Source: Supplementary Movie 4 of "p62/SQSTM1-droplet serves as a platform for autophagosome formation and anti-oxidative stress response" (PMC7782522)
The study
The authors examine the cytoplasmic structures formed by p62, a stress-inducible, ubiquitin-binding autophagy adaptor protein. They study their physical properties, their relation to autophagy and their role in the cell, using cultured cells and mice.

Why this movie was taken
It follows p62 in living cells after a stress is taken away. The cells are mouse embryonic fibroblasts (MEFs) from p62-GFP knock-in mice (p62-GFP KI/+), with autophagy genes intact. GFP is fused to the C-terminus of p62 and expressed under p62's own regulatory elements, so the grey-white signal reports p62-GFP. Cells were exposed to sodium arsenite (As[III]), an oxidative stress, which was then removed. A companion movie shows the same experiment in MEFs lacking Atg7, a gene essential for autophagy. Single panel, fluorescence only; there is no separate marker for nuclei, membranes or cell outlines. The printed clock runs from 0 min to 12 h, about 2 min per distinct frame if evenly spaced. Time 0 is presumably at or soon after arsenite removal. Scale bar 20 µm.

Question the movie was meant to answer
How do p62-GFP-positive structures behave over the hours after arsenite is removed?

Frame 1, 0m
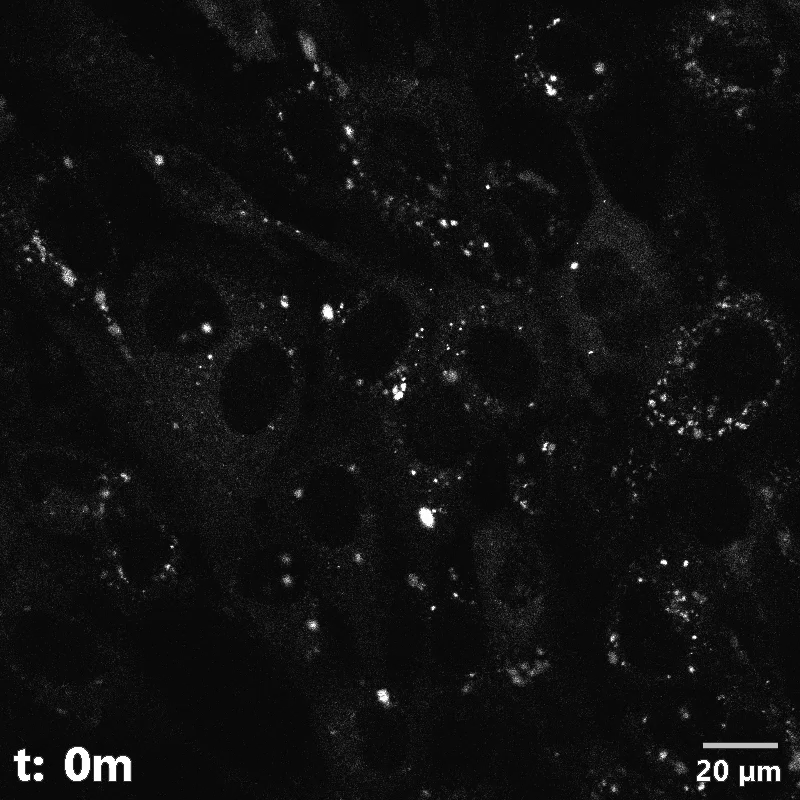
These fibroblasts are carrying p62 in two forms, a faint pool spread through the cytoplasm and a concentrated pool in discrete bodies, as expected of cells just coming out of arsenite. From other work, p62 chains through its PB1 domain and binds ubiquitin chains through its UBA domain; together these condense into bodies that gather ubiquitinated proteins. p62 also binds LC3 on forming autophagosomes, so the bodies can be carried to lysosomes, and it sequesters KEAP1, which frees NRF2 to drive antioxidant genes, including p62 itself. Arsenite damages proteins and activates NRF2, raising both ubiquitinated cargo and p62 supply.

Because the p62-GFP is made under its own control, the signal over the coming hours will reflect synthesis, condensation, dissolution and degradation together. With autophagy intact, the test is whether the bodies persist, grow or are cleared once the stress is gone.

At time 0 the cells differ widely. Some hold many small puncta around a p62-poor nucleus, others a few compact bodies, the largest about 3–5 µm across, which may be fused or clustered smaller ones. The dimmer, irregular perinuclear grains could be p62 bodies, or partly lysosomal autofluorescence; this single channel cannot separate them.

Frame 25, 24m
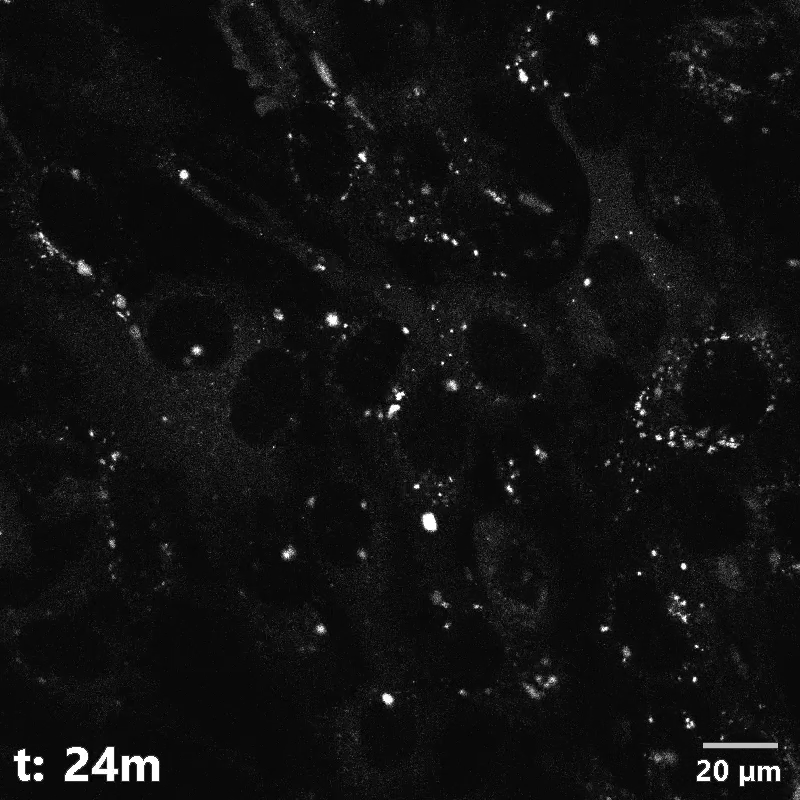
The larger p62 bodies have outlasted the first 24 minutes without arsenite, so they are not kept together only by the drug's continued presence. The largest compact bodies can be followed throughout at nearly constant size and brightness, moving little except with their cells. Stable p62 chains still bridged by ubiquitinated cargo would explain this, though slow exchange with the diffuse pool, which also remains, cannot be seen here.

Small puncta are more changeable: they shift and regroup around nuclei, and a few cells show fewer or dimmer ones. Local dissolution, autophagic capture or drift out of the focal plane could each explain that, so it is not yet clearance. Two bodies beside one nucleus now appear as one brighter body, possibly fused, possibly overlapping. One body persists within a nuclear shadow; p62 can enter nuclei, but it may lie above or below.

The fibroblasts remain motile: one has spread a broad, p62-diffuse lamella around its neighbour, while others advance or thin.

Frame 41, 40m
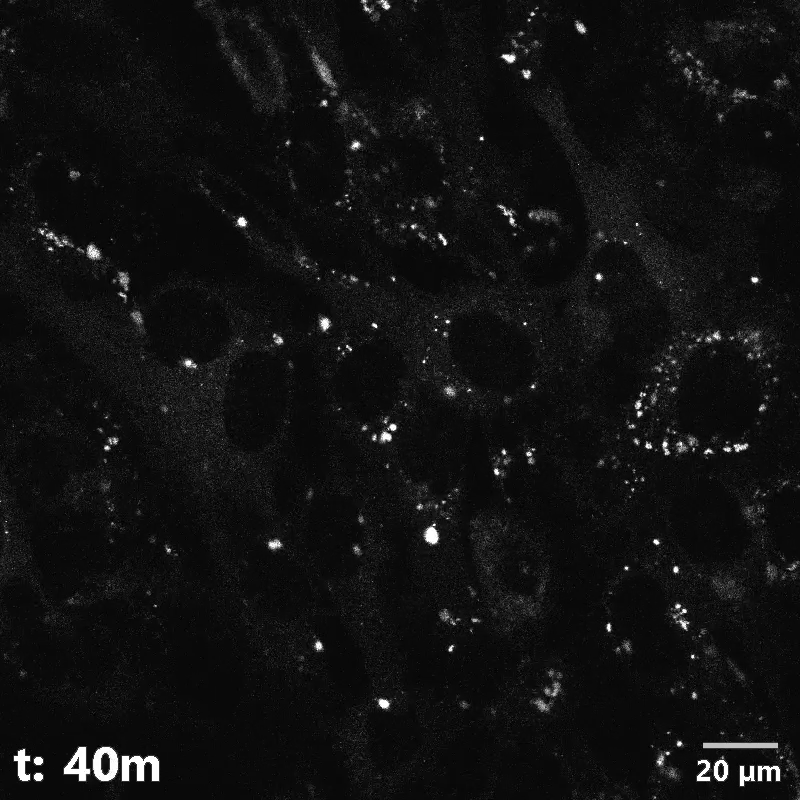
P62 bodies still show no general clearance at 40 minutes. The largest compact body keeps its size and brightness, and the cell with a perinuclear ring of puncta keeps the ring. The main change is that the cells carry and rearrange their bodies.

In one elongated fibroblast, a bright body near one end travels about 20 µm, mostly in a single burst between 28 and 32 minutes, then stops. That probably reflects detachment and recoil of the cell's tail, with the body carried along intact, rather than motor transport of the body alone. The cell's puncta near the nucleus regroup afterwards.

The body seen over a nuclear shadow has reached the nuclear rim as the nucleus shifted relative to it, favouring a cytoplasmic body above or below the nucleus over one inside it. Beside another nucleus, an irregular bright mass now resolves into several rounded bodies, so at least some large masses are clusters of touching bodies that have not merged. Whether autophagosomes are engaging them cannot be seen here.

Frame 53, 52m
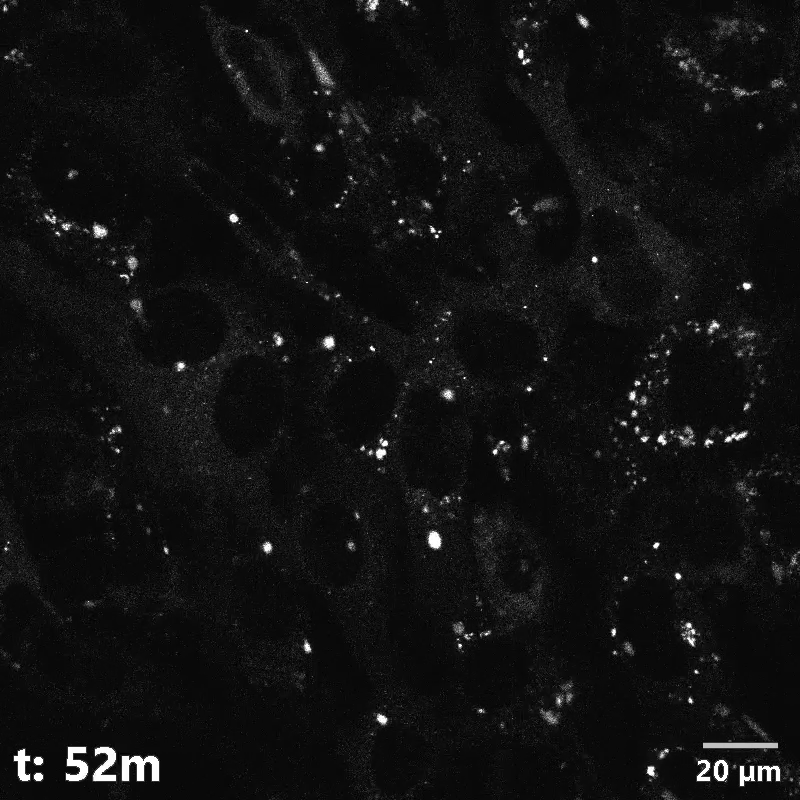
P62 bodies remain stable through 52 minutes: resolvable puncta are about as many as at the start, and their summed p62-GFP is nearly a fifth higher. Continued synthesis and condensation therefore at least match any loss, unless slight refocusing added signal. The largest compact body and the perinuclear ring persist.

Two bodies that met beside one nucleus at about 20 minutes now look like one. They kept a two-lobed outline until about 44 minutes, then became a single compact body by 48–52 minutes with their combined signal retained. That is what slow coalescence of a viscous condensate would give, although stacking in depth is not excluded. In autophagy-deficient cells, p62 bodies have been seen to fuse and to exchange p62 slowly [PMC5939046].

Most displacement follows the cells: a tight cluster shifts about 5 µm with its neighbouring nucleus and stays clustered, suggesting that it is held in the surrounding cytoplasm. One body moves about 9 µm from one side of a nucleus toward the other while dimming around 48 minutes, through partial p62 loss or, at least as likely, a change in depth.

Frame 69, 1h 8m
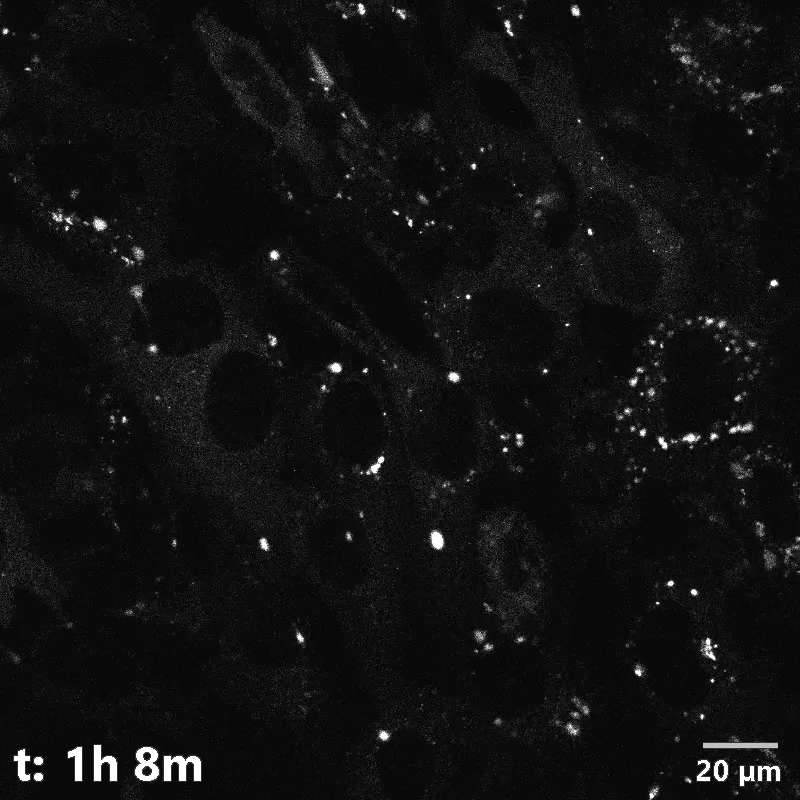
P62 bodies persist through just over an hour, but their number has begun to slip, by roughly a tenth to a seventh from its level at 40–52 minutes, while most of their summed signal remains. Early autophagic removal of small bodies would fit; dissolution, merging or movement out of the plane could contribute.

Beside one nucleus, a small bright body and a larger, dimmer one close from about 6 µm to 3 µm by 1 h, touch at 1 h 4 min and cannot be told apart at 1 h 8 min. The combined spot is about as bright as the two together, so overlap in depth explains it as well as coalescence does. The irregular cluster across that nucleus stays unmerged. The earlier joined pair elsewhere is drawn into an oval but does not separate, better support for true fusion.

In an elongated fibroblast, a body creeps about 5 µm outward until 1 h 4 min, then jumps nearly 20 µm back along the cell within 4 minutes, its brightness little changed. Tail recoil is the likely cause. The largest body and the perinuclear ring remain.

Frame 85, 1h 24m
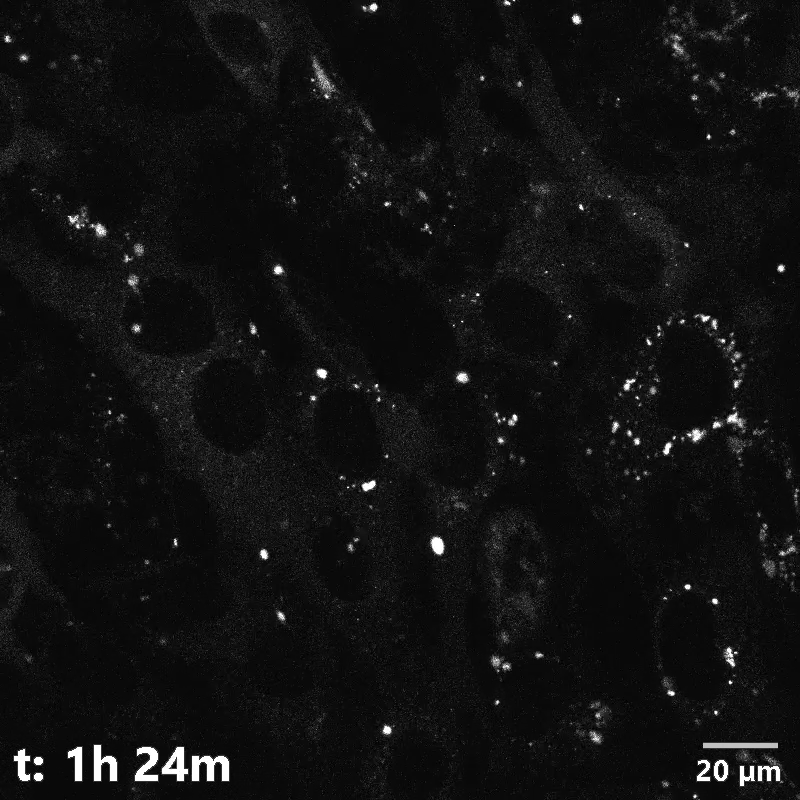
The p62 bodies are now thinning out across the field: resolvable puncta are down by about a fifth from their early peak, and the signal they hold by about an eighth. Most of the loss is among small puncta. With autophagy intact, removal of small bodies is a natural explanation, though dissolution, merging and cell movement could share in it.

The bright and dim bodies that overlapped beside one nucleus at 1 h 8 min resolve again. By 1 h 24 min they lie next to each other with centres about 3 µm apart, each keeping its own brightness. They had touched or lain one above the other without fusing, through gel-like interiors, an intervening membrane or simply different depths.

Beside another nucleus, an irregular chain of bodies gathers into a shorter, bright, two-lobed mass, by tighter packing or partial fusion. Over a third nucleus, a small body closes on a larger one to within about 3 µm. The perinuclear ring now lies closer to its nucleus, and the largest body is unchanged.

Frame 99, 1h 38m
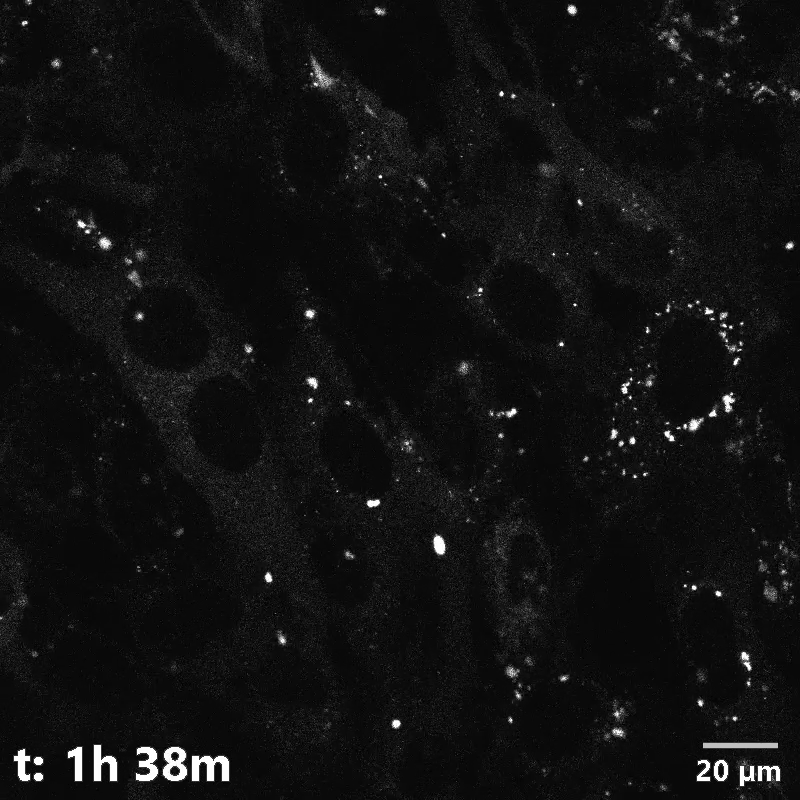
The gradual loss of p62 bodies continues: resolvable puncta are about a quarter below their early peak. The largest body, the perinuclear ring and the isolated compact bodies remain, so loss is uneven; autophagic capture of small bodies or their dissolution would both give this.

Two pairs behave differently. The small bright body and the larger, dimmer one beside one nucleus move from about 3 µm to 7 µm apart, mostly between 1 h 28 min and 1 h 32 min, each keeping its own appearance. Their lasting difference could mean different p62 content or depth, or a lysosomal identity for the dimmer one. Over another nucleus, a small body meets a larger one at about 1 h 28 min and stays with it. The two form one outline with two lobes at 1 h 38 min and hold about their combined signal, as early, slow coalescence would, although stacking in depth could look alike.

Elsewhere, the two-lobed mass travels about 5 µm with its nucleus and stays two-lobed. An isolated body creeps about 14 µm, roughly 1 µm/min, without marked loss of brightness, fitting slow cell movement better than fast motor transport.

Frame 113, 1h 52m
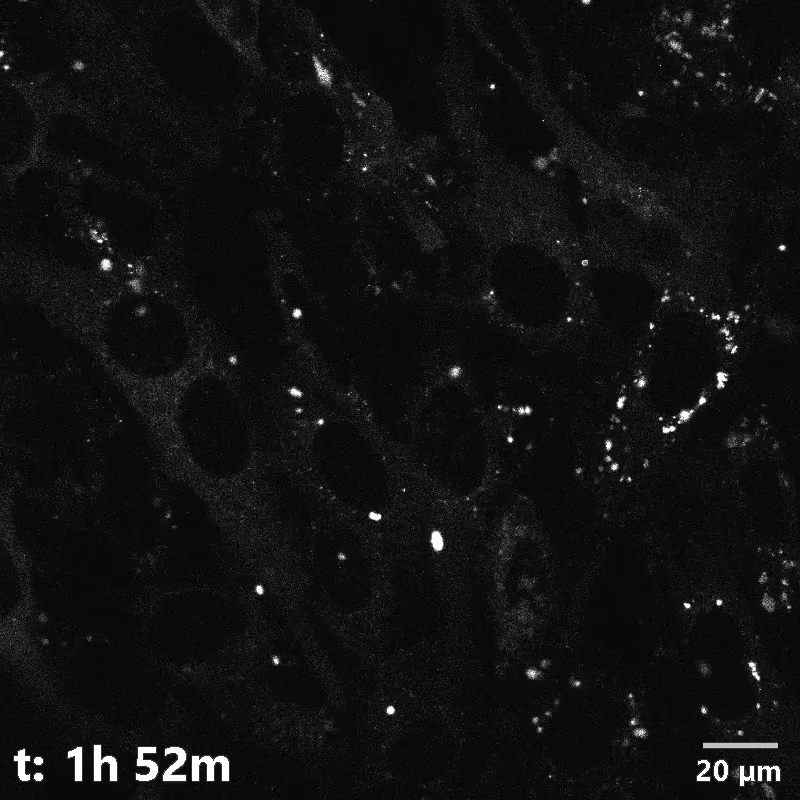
The p62 bodies are declining steadily almost two hours after arsenite removal: nearly 30% of the early puncta are gone and about a fifth of their signal. All parts of the field lose puncta, which argues against one cell leaving focus and fits removal by autophagy, with dissolution or merging as other routes. The largest body keeps its size and brightness.

The pair that met over a nucleus at 1 h 28 min has lost its two lobes and is a smooth, slightly elongated single body by about 1 h 52 min. Coalescence over some 20–25 minutes is the simplest reading, and its slowness would point to a viscous, gel-like interior. The two-lobed mass, by contrast, moves about 3 µm with its nucleus without rounding up.

In the cell with the perinuclear ring, scattered puncta on one flank draw into a narrow file, probably crowded as the cell narrows. Elsewhere a compact cluster loosens into a row of distinct bodies, so packing is reversible. One nucleus slides about 5 µm beneath or above a p62 body that stays nearly in place and dims, favouring a cytoplasmic body.

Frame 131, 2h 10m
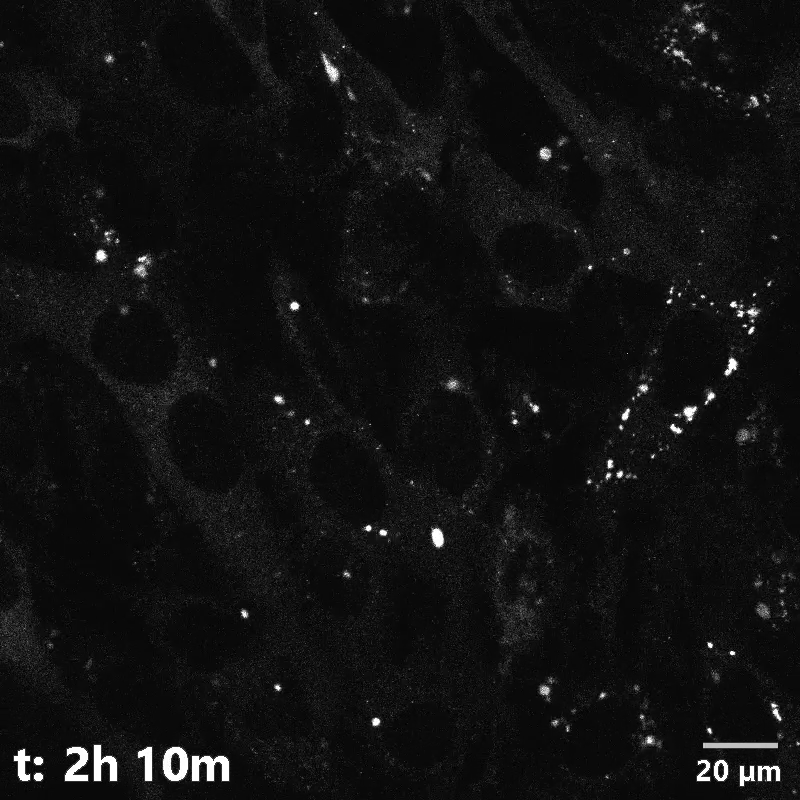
About 40% of the early p62 puncta have gone by two hours, though the large compact bodies remain. The steady, field-wide loss in cells with working autophagy fits removal of bodies faster than new ones condense; dissolution back into the diffuse pool is the main alternative.

The two-lobed mass shows that its halves had not merged. The lobes stay pressed together through about 2 h 8 min, then lie about 4 µm apart at 2 h 10 min as two compact bodies of similar brightness. Stiff interiors or an intervening membrane could prevent coalescence, and the parting probably reflects strain in the surrounding cytoplasm. The pair that joined over a neighbouring nucleus stays a single body over the same time, so contact has more than one outcome.

Near another nucleus, a hazy body becomes brighter and sharper after 2 h 4 min, which fits return to focus as well as p62 gain. The perinuclear ring is now drawn into files along both flanks of its elongating cell.

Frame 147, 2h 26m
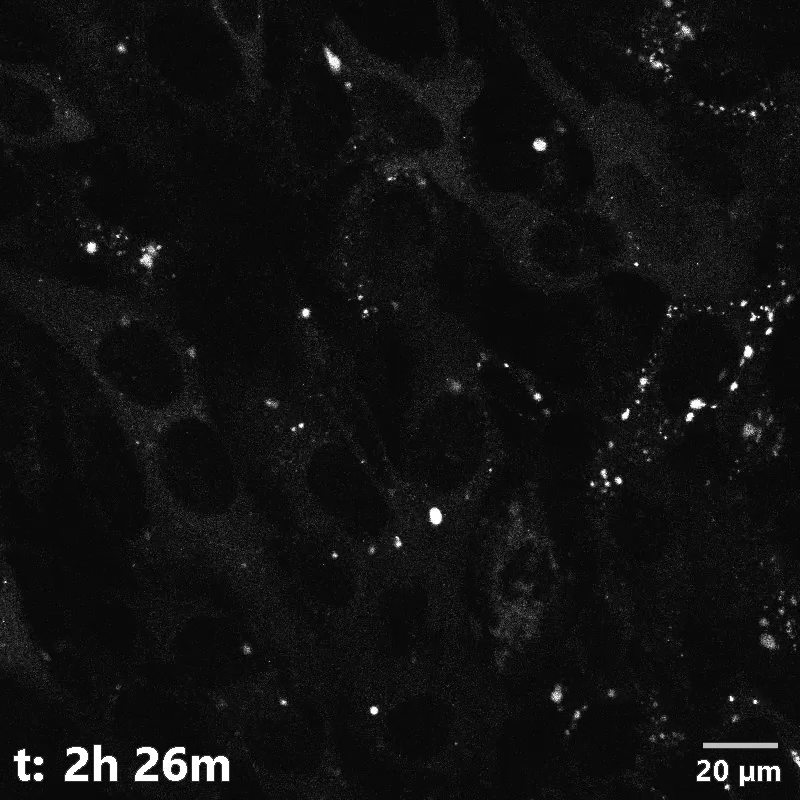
The fibroblasts continue to lose p62 from bodies, with about a third of the peak punctate signal gone, while they redistribute what remains. The largest body drifts about 6 µm and stays compact and bright.

The former two-lobed mass suggests that touching bodies can trade material. Its halves, similar in signal at 2 h 10 min, come together again at 2 h 12 min. From 2 h 16 min they lie about 7 µm apart as unequal bodies, one with about three quarters of the signal and one with about a quarter, while their total is nearly unchanged. A piece of one has probably been pulled off and added to the other, and a small satellite beside the larger body at 2 h 16 min fits that. A soft, viscous condensate sheared by cell movement would behave so, although depth differences could alter apparent sizes.

A small cluster beside the perinuclear-ring cell opens, mainly between 2 h 20 min and 2 h 24 min, into an arc about 20 µm long, probably as cytoplasm stretches around a moving nucleus. Several isolated bodies dim while others stay bright, so loss is piecemeal.

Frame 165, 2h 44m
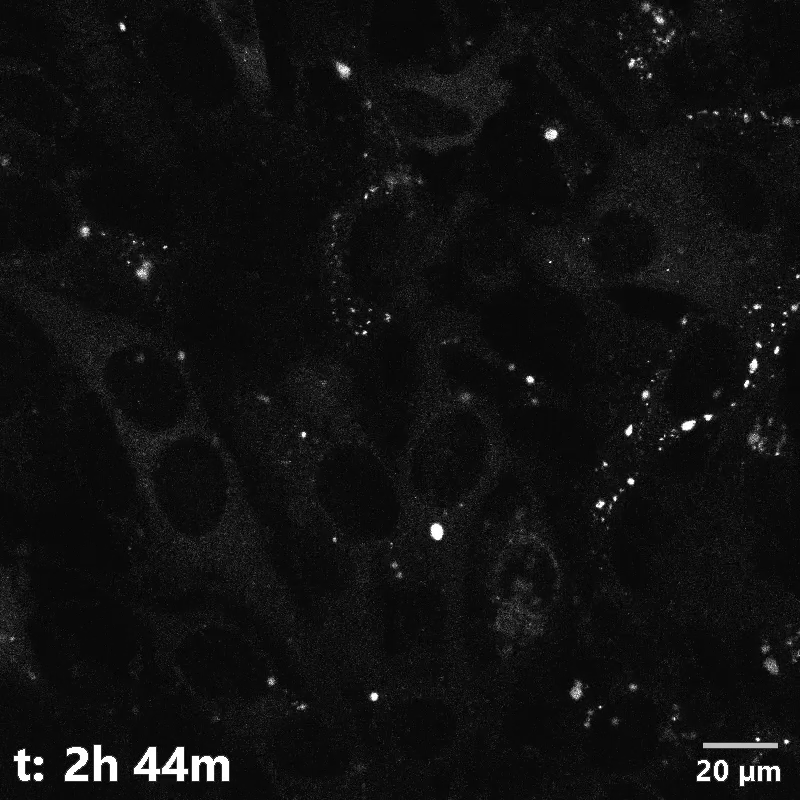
Nearly half of the early p62 puncta, and nearly half of the signal held in bodies, have gone by 2 h 44 min, with the loss spread across the field. The largest body stays near its earlier size, so clearance is not equal for all bodies.

In the puncta-rich cell, two adjacent bodies beside the nucleus become one mass by about 2 h 32 min. The mass then elongates along the lower flank, and by 2 h 44 min a larger, spindle-shaped body lies about 6 µm from a small one. The cluster ahead lines up in the same direction, so the cytoplasm is probably being drawn out. Deformation and splitting of a soft condensate could produce this, but so could separate bodies realigning.

Elsewhere, an isolated body at a thin process jumps about 10 µm in 2 minutes, probably by tail recoil. Its cell then gathers into a rounded, p62-diffuse disc. The body keeps its signal until 2 h 36 min and loses most of it within the next 4 minutes. Dissolution into that pool is possible, but rounding that lifts it out of focus fits such a sudden drop at least as well.

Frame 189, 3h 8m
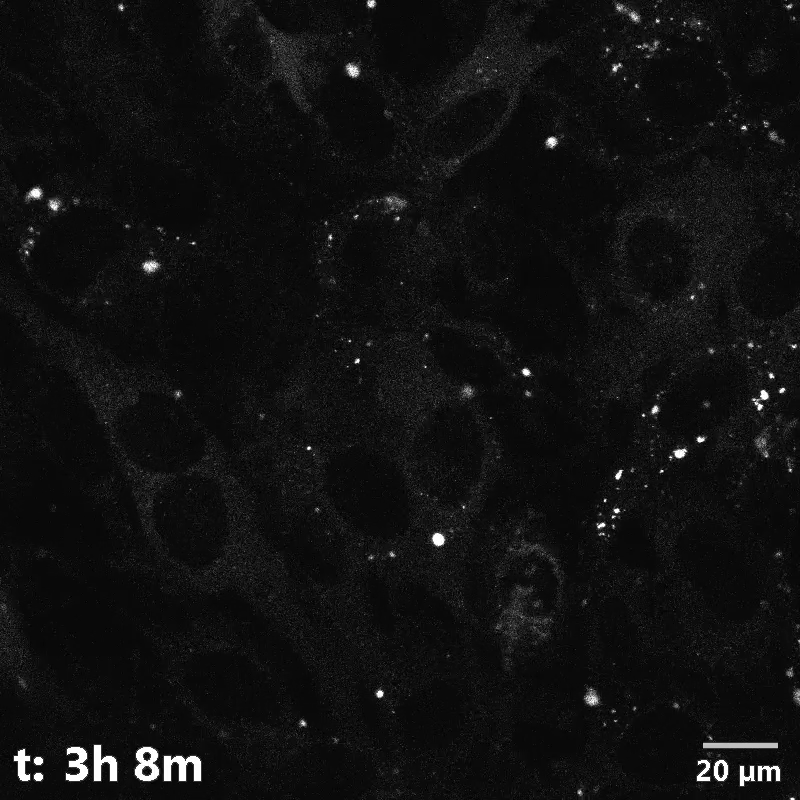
Just past three hours, p62 bodies hold only about half of their peak signal, and the puncta-rich fibroblast shows that those left are deformable. Its spindle-shaped body shortens and looks rounder, as expected if a soft condensate relaxes after being drawn out, although turning or a change in depth could look the same. It stays about 7 µm from its small neighbour. Along the opposite flank, a compact bright mass loosens from about 2 h 56 min into several small bodies, more likely a cluster dispersing than one body fragmenting.

At another cell's nuclear edge, two bright bodies close from about 17 µm to 6 µm between 3 h and 3 h 8 min, but remain separate. In the same area, an irregular, granular p62 mass draws together into a broader oval, through packing, fusion or refocus.

In the perinuclear-ring cell, the flank file thins while its lower puncta drift by about 10 µm. Movement and focus contribute there, but the field-wide decline makes some autophagic removal likely. The largest body persists, rounder and slightly smaller in outline than in the first two hours.

